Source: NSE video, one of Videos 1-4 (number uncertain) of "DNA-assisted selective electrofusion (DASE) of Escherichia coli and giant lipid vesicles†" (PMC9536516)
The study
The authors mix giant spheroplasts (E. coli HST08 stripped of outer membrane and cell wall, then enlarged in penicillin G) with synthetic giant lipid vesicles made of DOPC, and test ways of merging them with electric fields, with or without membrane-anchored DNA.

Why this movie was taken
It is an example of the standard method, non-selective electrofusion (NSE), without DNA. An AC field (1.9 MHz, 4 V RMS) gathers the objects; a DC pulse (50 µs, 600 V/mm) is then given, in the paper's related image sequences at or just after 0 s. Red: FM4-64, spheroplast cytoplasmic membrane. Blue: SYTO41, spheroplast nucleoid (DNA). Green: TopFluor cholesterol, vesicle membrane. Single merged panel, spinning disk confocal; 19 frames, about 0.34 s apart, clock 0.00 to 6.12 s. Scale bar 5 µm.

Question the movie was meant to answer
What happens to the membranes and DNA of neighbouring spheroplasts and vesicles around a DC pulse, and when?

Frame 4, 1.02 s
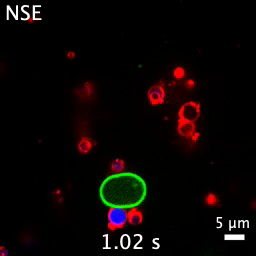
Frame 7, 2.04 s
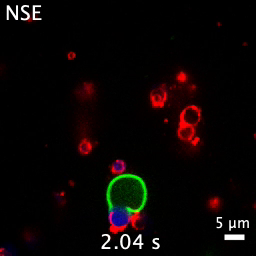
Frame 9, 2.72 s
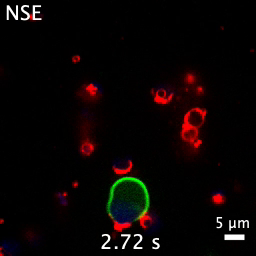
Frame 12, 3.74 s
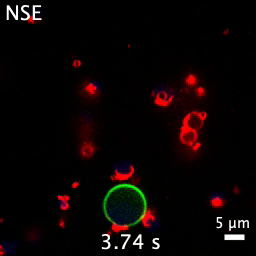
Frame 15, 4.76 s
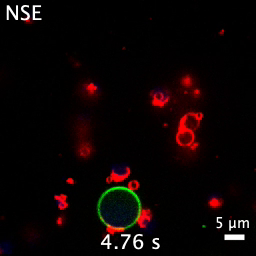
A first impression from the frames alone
Openings share one direction regardless of where the vesicle lies. Frames: the fused spheroplast opens toward the vesicle, while the cup and the vacuole-bearing spheroplast open in the same absolute direction, which for the cup means away from the vesicle. The ruptured neighbour does not fit, as its SYTO41 haze lies roughly on the opposite side. Established: a DC pulse hyperpolarises one pole and depolarises the other, and a resting potential makes the two unequal. Inference: a spheroplast may fuse only if its vulnerable pole faces the vesicle, and otherwise lyse outward. This would offer a simple control for non-selective fusion.

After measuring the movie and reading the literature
Do pulsed bacteria burst toward one side?
After an electric pulse, three of four scored wall-less bacteria in this movie open toward the top of the image, one of them already lopsided beforehand and the fourth opening to the side, so a shared direction set by the pulse is possible but untested.

The claim is that pulsed spheroplasts, bacteria without walls, open in one absolute direction whichever side the vesicle lies on, and that polarity plus resting potential chooses it. The decisive test, reversing a known polarity, was not done in the paper and cannot be done here.

Seen: three of four scored bodies open upward. The large spheroplast fuses into the vesicle above it by frame 7. The small one above the vesicle is still a closed ring at frame 7 and an upward-open cup from frame 8, its DNA stain 4 px, later 6-7 px, above the membrane centroid. The vacuole-bearing body points up, but was already 3-4 px off-centre that way. The fourth, beside the fused body, releases its haze sideways and slightly down. So only two of four are upward without a prior bias.

The upward offset is not a drift artefact. In s011 a false leftward release follows an 11 px per frame drift and vanishes when it stops; here drift is 1-3 px, mostly sideways, and the offset persists.

A simpler rule fits as well or better: fuse at the contact, burst on the free side. It fits all three vesicle-touching bodies, but it is post hoc, and only two of them burst. Fig. 6 shows the fused body and ruptured neighbour without discussing direction.

Polarity is not excluded. In s010 and s011 the spheroplast lies between vesicles and joins the upper, larger one. Across NSE movies and figures, four of five fusions open upward, p = 0.375; Fig. S8 opens downward, as do s003 and s004. These would refute a fixed image direction, but not a polarity rule, because polarity may differ between recordings. Dye crescents suggest it does: in s004, 52 of 60 synthetic vesicles are brighter below after the pulse, against 35 of 53 before, whereas in Fig. 8 crescents are on top. In both, the spheroplast opens to the crescent side: two of two, chance one half. Vesicles have no resting potential, so one-sided marking does not need one; it is dye, though, not openings. A count meant to test this in s004 failed its positive control.

One-sided permeabilisation of pulsed mammalian cells is well known, and its resting-potential explanation disputed. What would be new is burst direction and partner choice in spheroplasts, for which my open-access searches found no report. Verdict: observation partly confirmed, cause unknown, interest low.

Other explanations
1. Polarity-set vulnerable pole with resting potential (first reader), about 20%. For: 3 of 4 up; 2 of 2 sandwiched bodies fuse upward; the Fig. 1 schematic draws the DC field arrow downward, but it is a drawing, not a record. Against: the ruptured neighbour; NSE fusion 4 of 5 up gives two-sided p = 0.375; Fig. S8 fuses down. Downward cases refute it only if polarity was constant, which is not known.
2. Polarity effect without resting potential (electrophoresis, electro-osmosis, unequal pores), about 15%. For: in s004 synthetic vesicles show green YOYO-1 crescents below after the pulse, 52 of 60 pointing down, resultant 0.67, against 35 of 53, 0.25, before. In Fig. 8 crescents are at the top, which suggests polarity in the image differs between recordings. The spheroplast opens to the crescent side in both (s004/S7 down, Fig. 8 up-right): 2 of 2, chance 0.5. Against: the baseline already leans down; crescents are dye, not openings; DNA-assisted preparations.
3. Coincidence among four bodies, about 15%.
4. Channel-lag artefact, about 5%: real in s011, too small and in the wrong direction here.

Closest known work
Nearest opened: PMC8588460 (passages). Cells given 1-100 us pulses take up calcium more at the cathode side; it lists anode- and cathode-dominant reports and the disputed resting-potential idea. Same: one pole dominates, set by polarity. Differs: mammalian cells, ion uptake. PMC5910485 (opened, passages): dye entry at both poles then cathode-dominant after 220 us; resting plus induced potential judged insufficient. Left as new, if real: whole-body burst direction and choice of fusion partner in spheroplasts. PMC8188222, PMC4167692, PMC11164401: not opened; openings seen in search only. Eight searches gave no such report, in open-access titles and abstracts only.

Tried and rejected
Failed test: I tried to ask in s004 whether vesicles with spheroplasts above fill with dye more often than those below (12 and 15 vesicles; 1 and 0 above 40 grey levels). The circle finder missed the two obvious bright fusions, so its positive control failed and the result is unusable either way. Its crops again show lower-side crescents.
Rejected: common leftward release in s011, which follows the drift. An earlier reading that fusion is upward throughout the paper was dropped after Fig. S8, s003 and s004. s002 changes focus and gave no usable direction. The combined fused-plus-ruptured centroid in a check mixes two bodies and was not used. Mean frame-to-frame differences show no repeated frame in the main movie.

